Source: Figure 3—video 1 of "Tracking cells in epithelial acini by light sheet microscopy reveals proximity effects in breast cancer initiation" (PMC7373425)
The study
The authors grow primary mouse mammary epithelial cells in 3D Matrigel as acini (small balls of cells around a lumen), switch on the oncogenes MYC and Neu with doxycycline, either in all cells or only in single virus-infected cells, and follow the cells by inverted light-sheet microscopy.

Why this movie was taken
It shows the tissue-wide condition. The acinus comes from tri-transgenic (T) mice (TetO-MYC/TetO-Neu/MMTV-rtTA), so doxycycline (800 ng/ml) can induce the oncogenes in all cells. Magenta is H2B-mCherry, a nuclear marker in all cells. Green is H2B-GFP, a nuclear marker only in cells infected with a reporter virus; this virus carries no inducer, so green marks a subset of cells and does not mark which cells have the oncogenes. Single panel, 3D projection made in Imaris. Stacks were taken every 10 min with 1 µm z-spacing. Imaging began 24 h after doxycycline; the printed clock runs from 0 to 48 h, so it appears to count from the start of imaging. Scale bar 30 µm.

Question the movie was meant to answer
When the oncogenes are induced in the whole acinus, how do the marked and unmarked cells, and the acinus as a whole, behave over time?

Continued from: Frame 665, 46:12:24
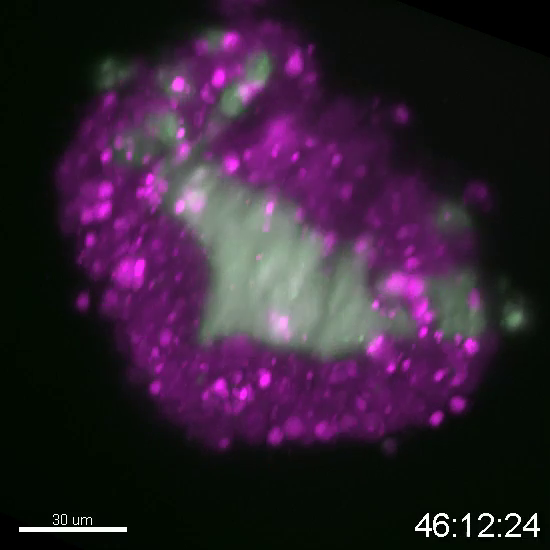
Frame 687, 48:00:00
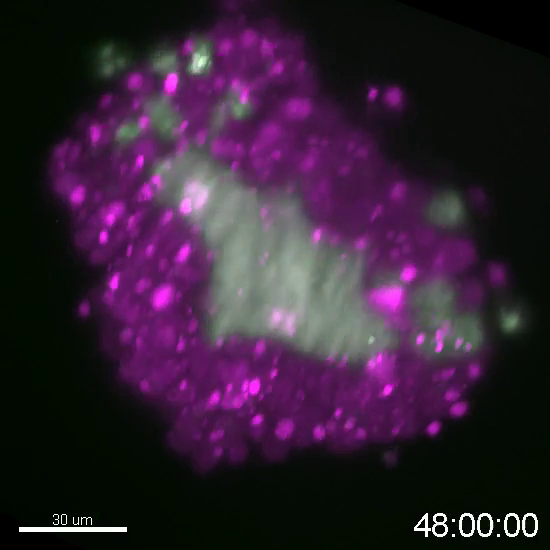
The acinus ends the movie still turning over cells while holding together around an open lumen. At the upper edge, a compact, very bright H2B-GFP body appears by 47:00 and stays bar-like or lumpy to 48:00. Its chromatin is condensed, but with no daughters resolved, mitosis and death both fit. In the upper flank, a dim, clumpy nucleus gives way to a bar about 11 µm long at 47:42, then to smaller bodies by 48:00. This resembles metaphase and weakens my breakdown reading, although fragmentation remains possible.

The opposite-flank block separates into two lobes and no longer joins the lumen, favouring overlapping infected cells over a side pocket. Condensed bodies persist over the lumen, and an H2B-mCherry body beyond the upper margin gains a small companion, consistent with shedding of an unlabelled dying cell.

The acinus averages roughly 120 µm across, up from about 75–80 µm, and is now elongated, about 138 by 107 µm. With the oncogenes induced tissue-wide, it has enlarged despite death, and no intact infected cell has clearly escaped.

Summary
MYC and Neu can be induced in every cell of this acinus, so H2B-GFP marks traceable samples, not a mutant minority. At 0:00:00, 24 h after doxycycline, six infected cells sit in a cohesive epithelium about 75–80 µm wide, with some condensed nuclei already present. All six divide once by 8:27. A second round follows, with two divisions at about 19:20, five between 22:12 and 24:41, and one at 28:22. The upper cells that can be followed take roughly 15–20 h between divisions. Unlabelled cells also divide, and most daughters stay in the wall.

The wall encloses a probable lumen, whose GFP-channel haze becomes sharply bounded by 17:24 and remains at 48:00. After 28:22 no infected division is clear, although condensed bars near 47:00–47:48 could be mitotic. Infected nuclei instead break down near 25:11, 29:10, 33:15 and 38:14, usually with compact pieces ending at or beyond the outer edge. The outline becomes lobed, and mean diameter reaches about 120 µm by 48:00. Proliferation probably outpaced loss early, while later widening may also reflect lumen and wall remodelling.

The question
Partly answered. Marked and unmarked cells mostly stay together in one enlarging, lumen-containing acinus; the frames at 0:00:00, 17:24:44, 37:56:13 and 48:00:00 show this. Cells of both populations divide in the wall, and condensed nuclei and fragments appear in both. No intact infected cell clearly leaves. The one rounded H2B-GFP nucleus that moves beyond the upper-flank edge at 42:25 becomes ragged by about 44:30, which fits extrusion of a dying cell, though brief exit of a living one cannot be excluded.

Oncogene-driven growth is plausible, but this single acinus has no uninduced control, oncogene readout or membrane marker. Alone it cannot show whether tissue-wide induction changes cell retention compared with single-cell induction.

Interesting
1. The bounded lumen haze strengthens, fluctuates and changes shape. It rises in the mCherry channel as well as the GFP channel, so it is probably autofluorescent secretion or both histone markers from dying cells, not GFP alone. Another acinus of the same study keeps a dark interior despite many more H2B-GFP cells, which weakens simple light scatter. I am fairly confident of a lumen but unsure of its contents. Apical-membrane staining, optical sections and spectra from acini without either reporter would test this.

2. Bright condensed bodies increase gradually, from about 15 resolved at the start to 30 by 9–10 h and nearly 60 after 40 h, some over the lumen and some outside the basal edge. A few are mitoses. This could mean MYC-sensitised death with shedding to both surfaces, or slow clearance of debris. The increase is clear; cause and luminal shedding are uncertain. Cleaved-caspase-3 imaging, caspase inhibition, and uninduced and low-light controls would separate oncogene effects from phototoxicity.

3. The outline becomes lobed as outer cells bulge while the wall holds together. Crowding, weakened junctions or altered matrix contact could cause this. The shape change is clear, its mechanism a guess. E-cadherin and laminin imaging, with actomyosin or protease inhibition, would test it.

